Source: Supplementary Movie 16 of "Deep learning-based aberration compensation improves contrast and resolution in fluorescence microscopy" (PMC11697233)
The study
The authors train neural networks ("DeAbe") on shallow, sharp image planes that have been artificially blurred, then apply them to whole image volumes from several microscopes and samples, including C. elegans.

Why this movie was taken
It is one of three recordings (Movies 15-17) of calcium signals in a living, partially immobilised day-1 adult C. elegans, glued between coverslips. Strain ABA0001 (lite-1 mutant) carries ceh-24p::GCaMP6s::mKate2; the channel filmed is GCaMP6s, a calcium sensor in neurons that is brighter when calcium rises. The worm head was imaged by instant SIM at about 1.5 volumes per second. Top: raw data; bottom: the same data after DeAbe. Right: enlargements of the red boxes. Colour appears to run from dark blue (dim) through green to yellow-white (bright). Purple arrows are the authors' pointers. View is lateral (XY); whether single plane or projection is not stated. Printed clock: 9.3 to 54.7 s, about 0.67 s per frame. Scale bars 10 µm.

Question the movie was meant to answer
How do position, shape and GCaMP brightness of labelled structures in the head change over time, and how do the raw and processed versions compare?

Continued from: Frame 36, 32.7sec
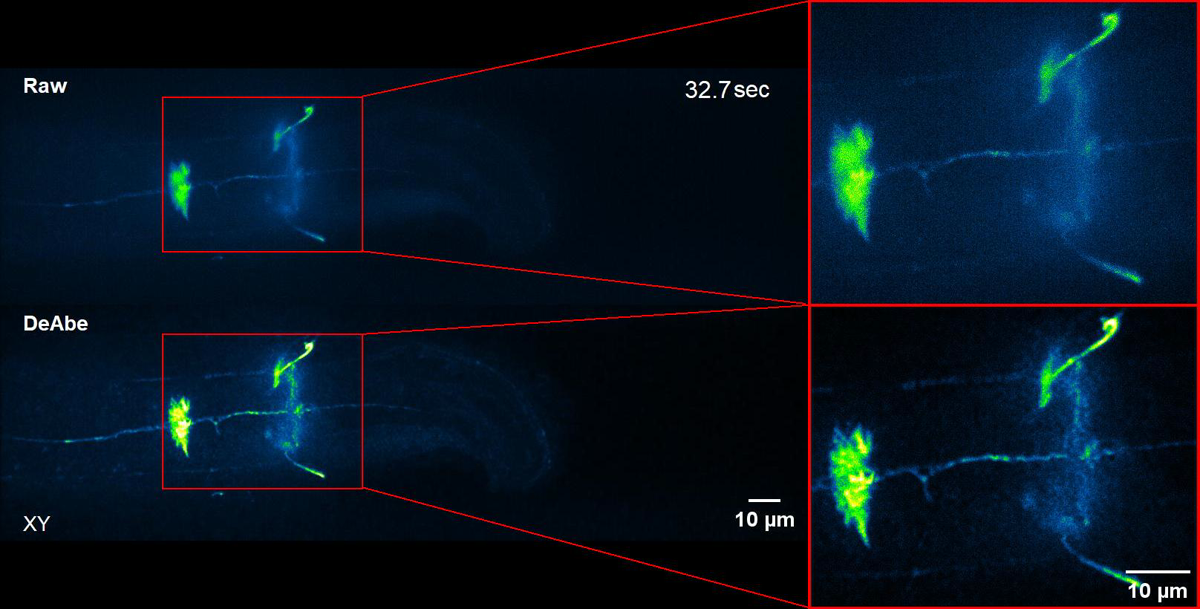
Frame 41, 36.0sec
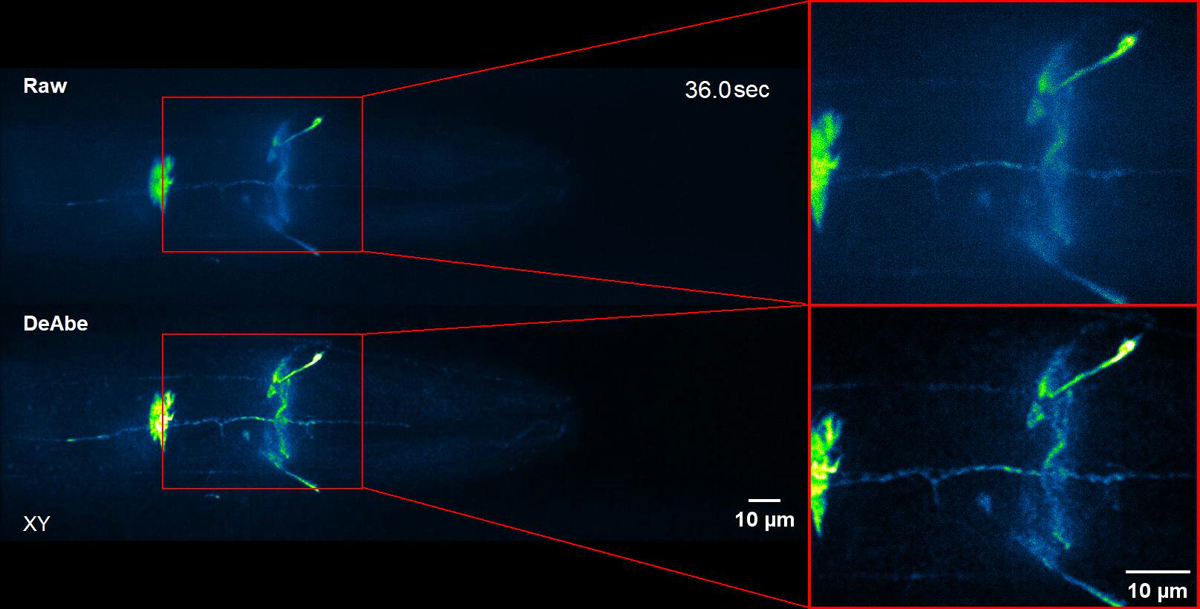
The worm holds its bend away from the brighter neurons until 34.0 s, then straightens its head by 34.7 s and stays still, probably as the contracted head muscles relax or their opponents engage. The pharynx pulls back mostly in that same step: m8 retreats about 6 µm overall and the ring 3-4 µm. The bright lateral body shifts about 4 µm inward while the opposite process's end moves about as far outward, so the whole neck swings back toward the side the tip had bent to. This reverses the earlier counter-bend and fits mechanical coupling of tip and neck. The lateral body also tips forward, its hooked end straightens, and its elongated neighbour separates into lobes.

A wavy ring strand beside these cells stands out again at 34.7 s, even in raw data, and persists. It was faint during the sustained bend away but visible in the brief one at 30.0 s, so a link to posture is weak. Its return coincides with the neck's shift and the lobes' rearrangement, so tilt or overlap explains it well. The cells across the head do not brighten with it, which also argues against a shared calcium rise here.

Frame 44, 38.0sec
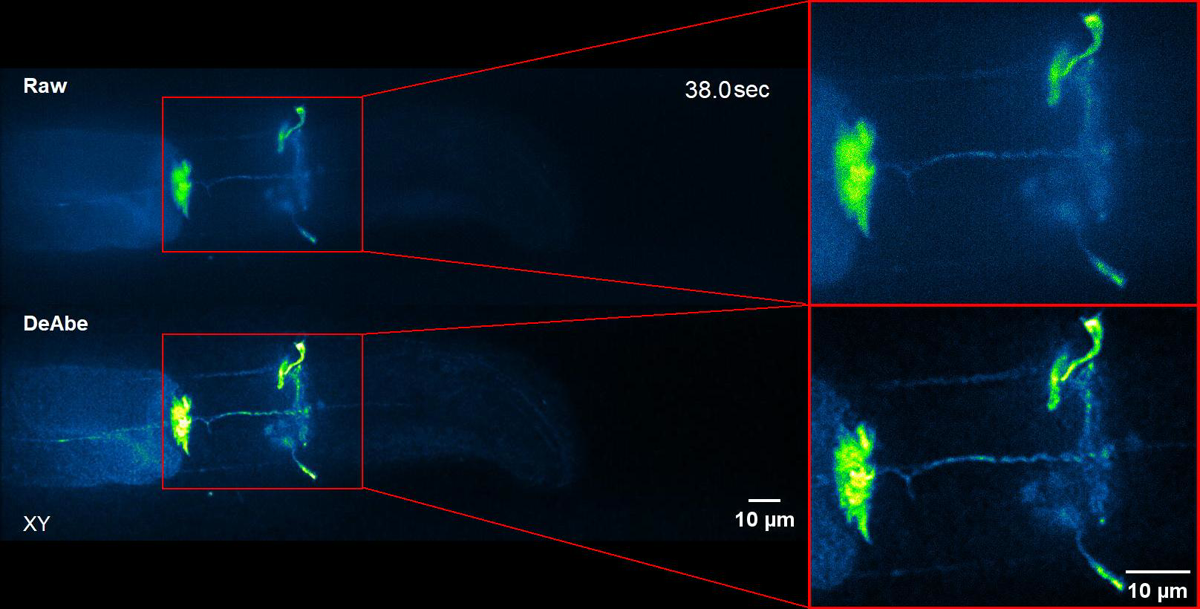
The worm ends its pause with a quick swing: the still head turns its tip toward the brighter neurons by 37.4 s, then curls away by 38.0 s, probably as opposed head muscles take turns shortening. In that last step m8 and the nerve ring thrust forward together by about 5-6 µm. The bright lateral body instead moves back by 6-7 µm and outward by about 6 µm, so its straight process buckles into an S. The ring's crossing with the central process shifts toward that side too, repeating the neck's counter-bend.

The wavy ring strand persists through the bend toward the bright cells and is lost on the bend away. The ring changes shape at the same moment, so this does not by itself show posture-linked calcium. The elongated neighbour's lobes join without a clear change in raw signal during the curl, and the cells across the head stay dim. The opposite process's end brightens, but it had already begun to do so before the curl. A roll or depth change remains more likely here than opposed calcium signals.

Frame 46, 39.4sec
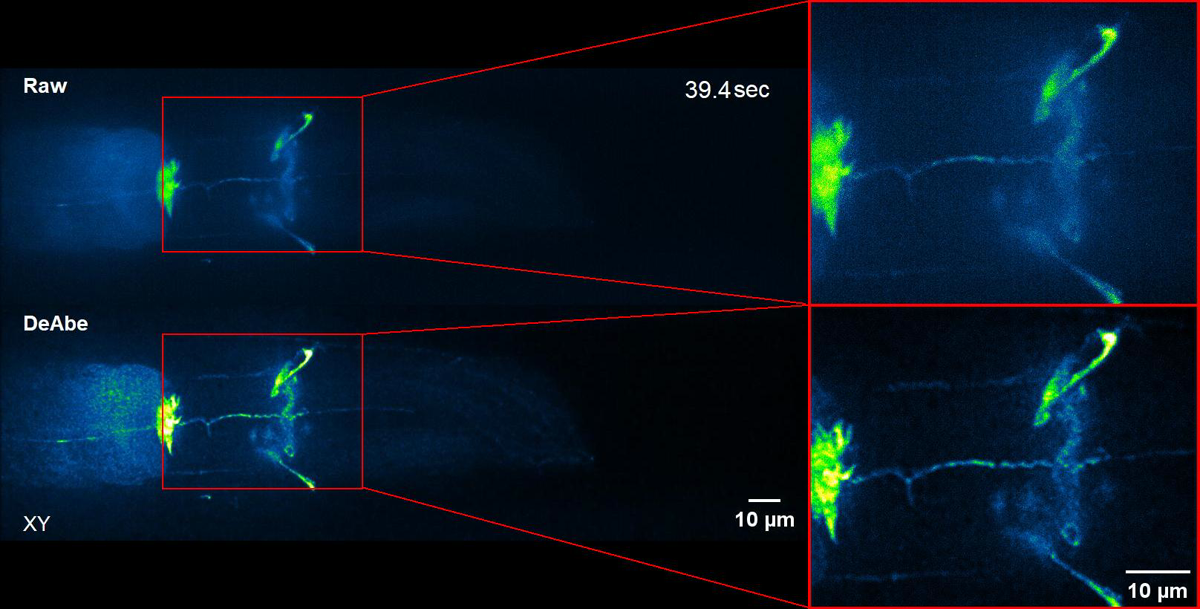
The worm holds its curl until 38.7 s, then lets it go. By 39.4 s the tip has extended by about 8-10 µm and partly straightened, still angled away from the brighter neurons, probably because contracted head muscles relax or their opponents engage. m8 and the nerve ring slip back together by about 4 µm, and m8's front regains its fingers. The bright lateral body instead moves forward and inward and the opposite process's end moves outward, undoing the counter-bend. The buckled process is pulled almost straight.

The central process's side branch stays almost in place while m8 and ring slide past it. That suggests this process is held by the body wall, as expected for a sublateral cord.

The wavy ring strand returns faintly as the curl loosens and the process ahead of the ring reappears, as a roll or depth change would produce. The bright group and the cells across the head stay at their low level, so no shared calcium change accompanies the release.

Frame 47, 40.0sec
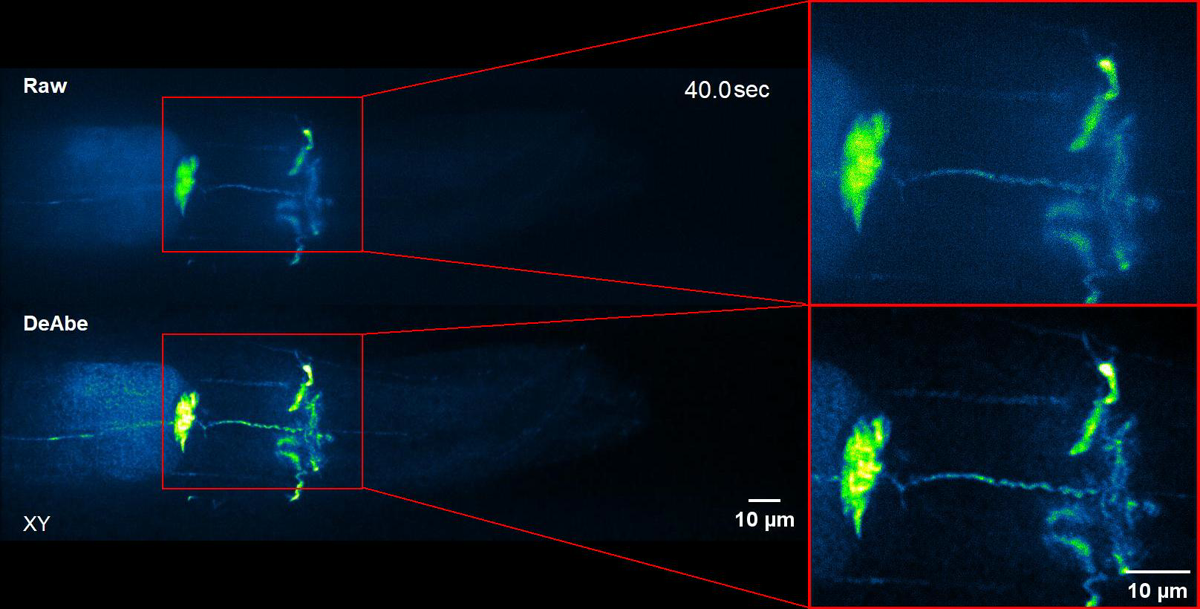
The worm relaunches its forward reach, swinging its tip back toward the midline and extending it about 15 µm within one volume, probably as head and neck muscles shift contraction. The nerve ring advances about 8 µm and m8 only 5-6 µm, so the front of the pharynx region is stretched slightly. The lateral attachments do not follow: the bright body shifts about 5 µm inward, kinking its process against its advancing neighbour, while the opposite process's end slips back and outward and crumples into a zigzag. The ring's crossing moves the same sideways way, so the neck again counters the tip.

The central process's side branch stays put as m8 rides up almost to it, strengthening the case that this process is held by the body wall.

Two curved cell bodies opposite the bright group emerge from a blur, gaining about three quarters in raw signal, and the ring and bright group rise with them, while m8 does not clearly brighten. The central process is still at its clearest, with its side branch in place, so the view has not yet rolled away from it. A shared calcium rise therefore looks likelier than a roll alone, and it begins with a forward reach as the rise at 10.7-12.0 s did. The cells' sharper edges leave room for a depth change.

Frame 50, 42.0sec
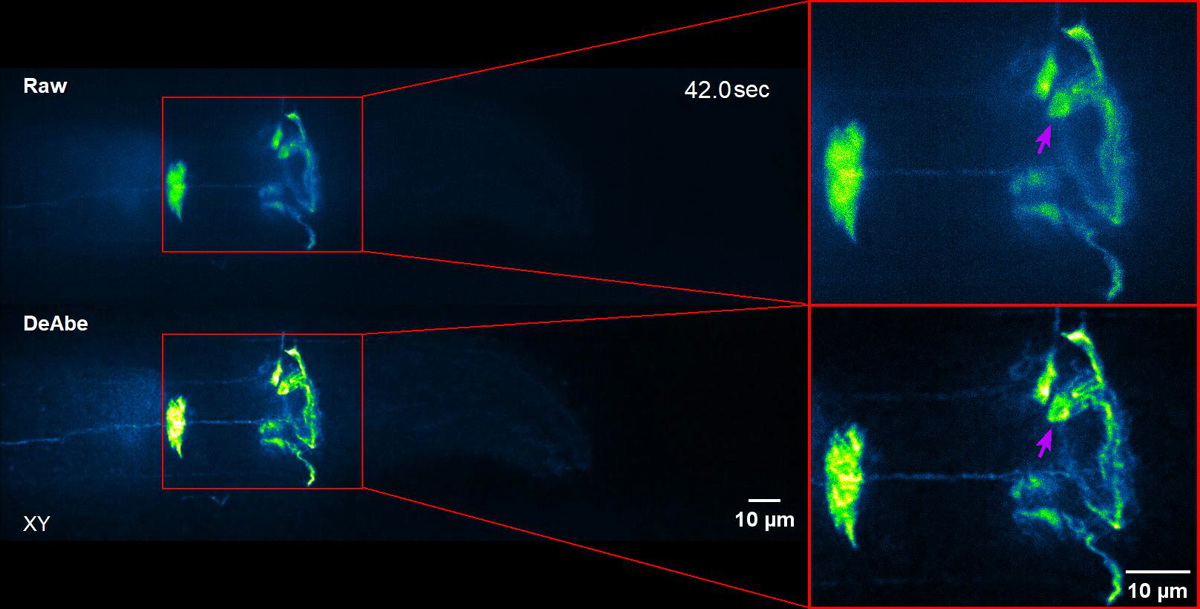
The worm drops its forward reach and curls its head tip away from the brighter neurons, probably as head muscles on the opposite side shorten. The neck answers first: by 40.7 s the bright lateral body has already moved most of its roughly 5 µm back and outward, while the strong curl appears only at 42.0 s. The opposite process's end moves inward as its zigzag is pulled nearly straight, repeating the counter-bend. m8 stays put until 41.4 s, then retreats about 3-4 µm, with the ring also slipping back slightly.

The elongated neighbour separates into two bodies: a spindle with a thin outward process, and an arrowed cell whose neurites fan into the ring. They were probably overlapping neurons.

The ring, the bright group and the cells across the head go on brightening together, and their summed raw signal reaches about twice its 39.4 s level by 42.0 s, while m8 does not change. The largest step comes at 40.7 s, when the head is straight and the central process is still strong, so neither the curl nor loss of that process sets it off. The ring then opens into a loop as the central process fades, which a roll could explain. Shared calcium entry plus a later roll fits this order best.

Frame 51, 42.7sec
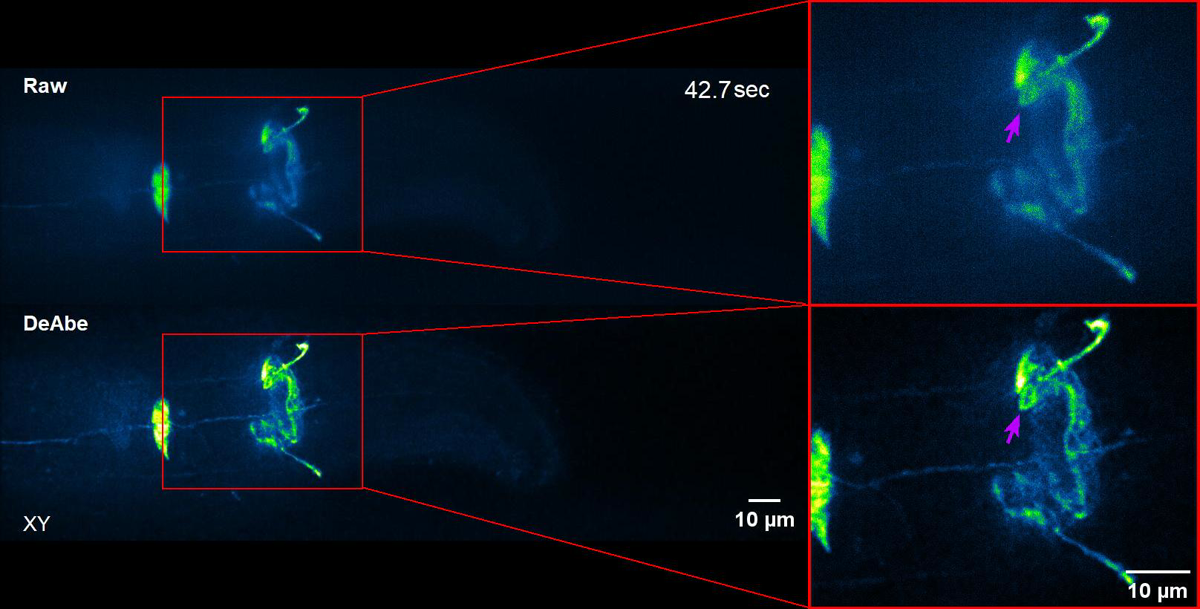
The worm pulls its head back sharply while keeping the tip curled away from the brighter neurons, probably because body-wall muscles shorten while the bend is still held. The tip retracts about 8 µm, and m8 and the nerve ring slip back nearly together by about 5 µm. The bright lateral body instead shifts about 3 µm forward and slightly outward, and the opposite process's end moves forward and inward. Both processes are drawn out into straight oblique lines, as expected if their outer ends are held near the body wall.

m8 keeps the smooth lens shape it has had since 40.7 s, so its fingers disappeared during the forward reach and not in this pull-back.

The spindle and the arrowed cell close up again, and the central process becomes traceable ahead of the ring. Much of the ring dims too in raw data, yet the cells and ring stay well above their level before 40.0 s. Falling calcium could contribute to the dip, but the simultaneous rearrangement favours a roll or depth change.

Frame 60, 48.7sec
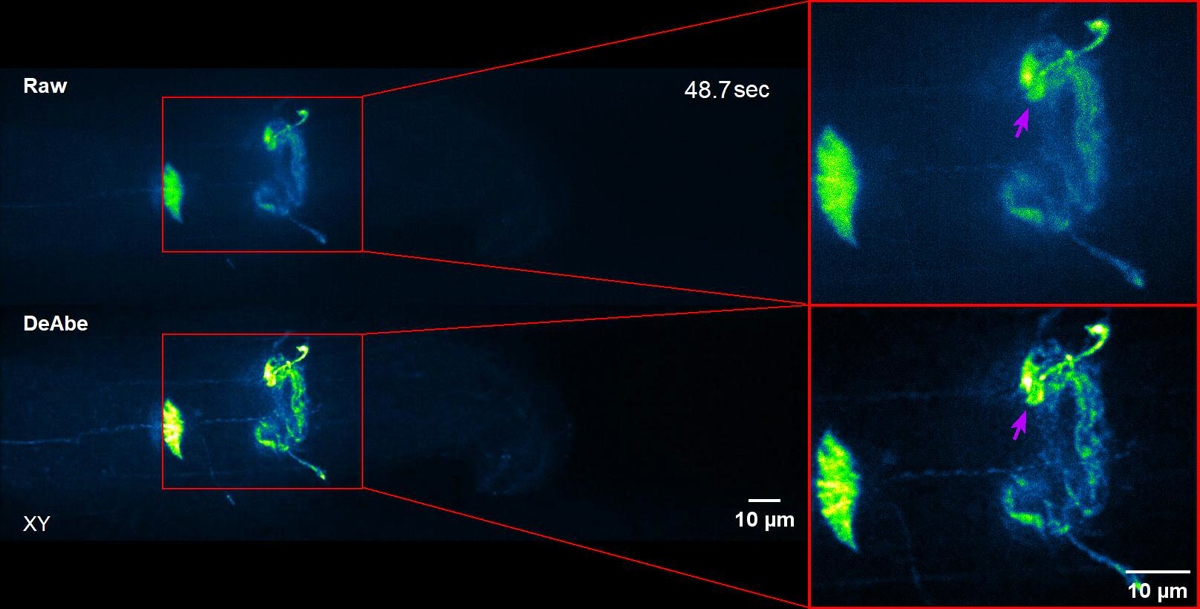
The worm now repeats one movement: it curls its head tip away from the brighter neurons and straightens it again, probably as muscle on the curling side shortens and relaxes. The head eases slightly at 44.0 s but stays bent, curls tightly at 44.7 s, straightens at 45.4 s, curls again at 46.0-47.4 s, nearly straightens at 48.0 s and is curled at 48.7 s. m8 follows only loosely: it lies back at 45.4 s and is still back as the curl returns at 46.0 s, comes forward by 46.7-47.4 s, drops back at 48.0 s and then advances about 6-7 µm at 48.7 s. The nerve ring moves much less, so the rear pharynx closes on it with each advance.

The neck counters the tip again: at 48.0 s, as the head straightens, the bright lateral body shifts about 3 µm inward, the opposite process's end moves outward, and the arrowed neurons stretch into a wedge. When the head curls, they fold back into a compact cluster.

Because these shapes recur with posture, mechanics explains them well. The ring and the cells on both sides stay raised through straight and curled postures, a little brighter at 45.4 and 48.0 s when the head straightens. Packing or depth could produce that modest difference, whereas the sustained elevation fits tonic calcium better than bend-locked activity.

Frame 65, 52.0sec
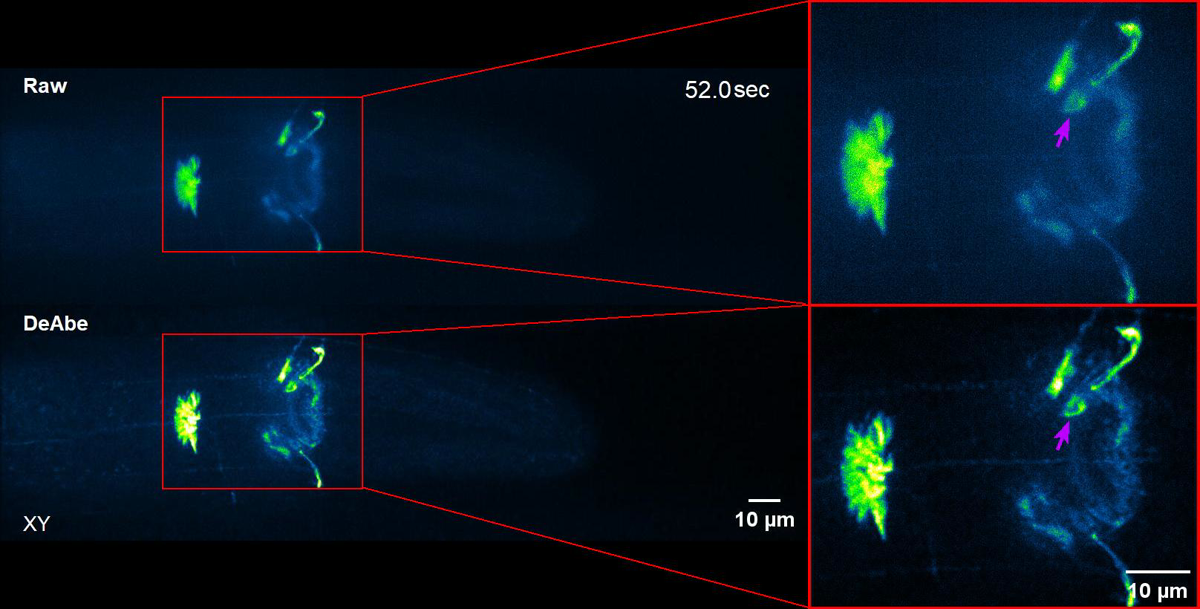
The worm straightens its head, re-curls once away from the brighter neurons, then uncurls as its pharynx reaches forward, probably as opposed head muscles shift contraction. The tip is straight at 50.0 s, curled at 50.7 s, extending at 51.4 s and nearly straight again by 52.0 s. m8 slips back with the first straightening but stays back through the curl, then moves forward about 9 µm in two steps while the head uncurls, so the pharynx can move independently of tip bending. The ring advances less, about 6-7 µm, so m8 again closes on it and regains its fingers.

The arrowed neurons tighten from a folded cluster into a wedge, then separate at 52.0 s into a bright spindle and a small, dimmer cell. The ring and the cells across the head dim with them, losing about a third of the summed raw signal between 50.7 and 52.0 s, while m8 and the spindle stay bright. The central process remains faint, so the view has not returned to the one seen in the earlier dim period. A shared fall in calcium, accompanying a pharyngeal thrust as at 25.3 s, is therefore at least as likely as lost overlap or a roll.

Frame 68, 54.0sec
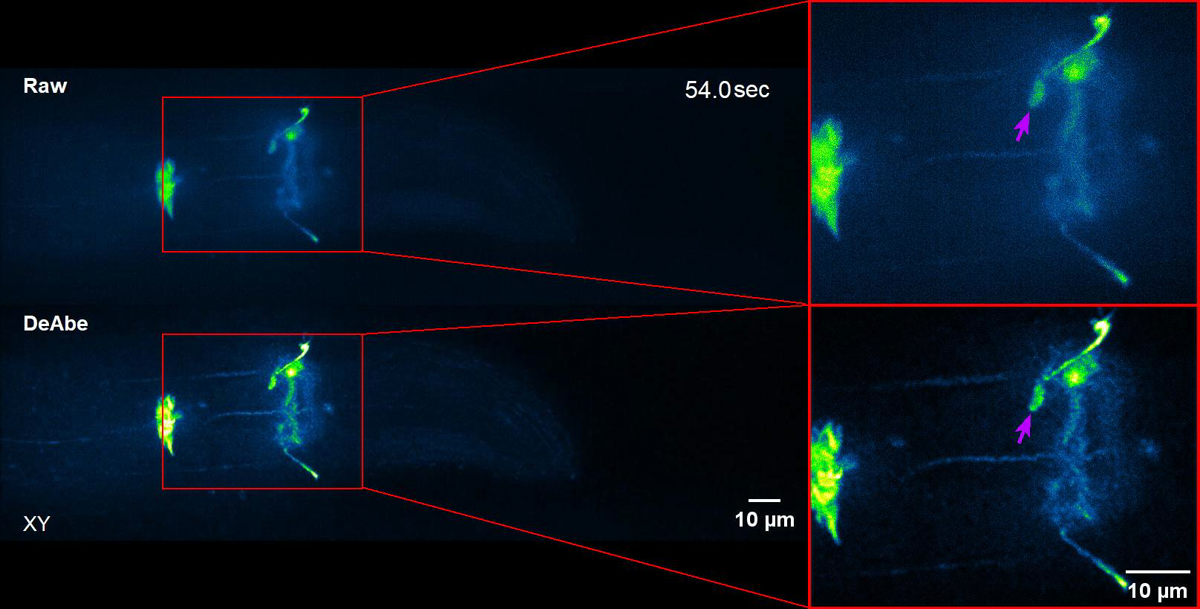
The worm breaks off its forward reach in stages, then pulls back hard while curling its head, probably as opposed head muscles alternate and body-wall muscle shortens. The tip retracts by 52.7 s, extends toward the brighter neurons by 53.4 s, then curls away by 54.0 s. m8 slips back about 2 µm, recovers slightly, then retreats roughly 5 µm in the last step, becoming narrower. Curls at 48.7 and 54.0 s thus carry m8 in opposite directions, which again shows pharynx movement and tip bending can be uncoupled.

The spindle and arrowed cell overlap at 52.7 s, separate at 53.4 s, then rearrange: the arrowed cell slides back with the ring, while a compact bright body appears ahead of it, across the lateral process. This is probably the spindle, left behind and tilted, though another cell is possible.

The spindle fades between 52.0 and 53.4 s, and the cells across the head settle at the low, diffuse level seen at 26.7-39.4 s, so the dimming that began before 52.0 s is complete on both sides. At 54.0 s the ring folds into a band with hardly any gain in raw signal, and the central process sharpens, which fits strand overlap or a roll more than new calcium entry.

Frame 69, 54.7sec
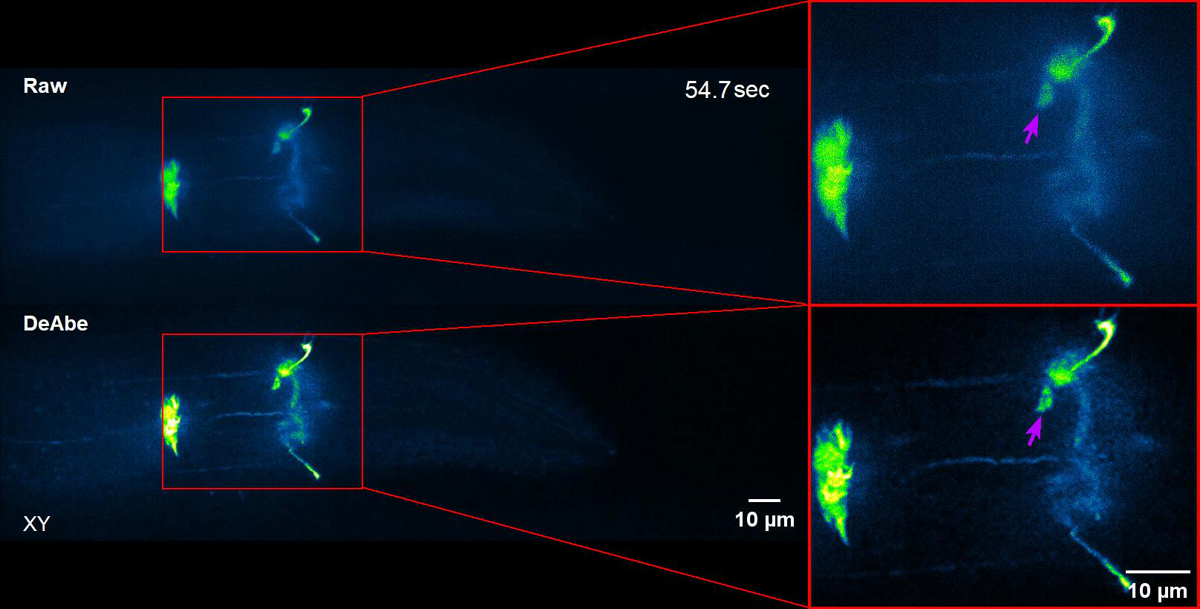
The worm ends the recording by letting go of its curl and reaching forward again, probably as the shortened head muscles relax or their opponents engage. Its tip extends about 11 µm and partly straightens, still angled away from the brighter neurons, yet m8 and the nerve ring advance only about 2 µm. Most of this movement is therefore confined to the head ahead of the ring.

The opposite process's outer end hardly moves while its inner end travels with the ring, again fitting tethering near the body wall. The arrowed cell moves slightly forward as the compact bright body slides back about 2 µm, bringing them nearly into contact. The lateral process now runs into the compact body rather than across it, which strengthens its identification as the spindle.

The ring is diffuse but hardly changes in raw signal, and the neurons on both sides remain at their low level while m8 stays bright. This reach has not brought a rise like those that began at 10.7 and 40.0 s, so extending the tip alone is not enough; in both earlier cases the ring itself also moved well forward. Residual motion is clear to the end.

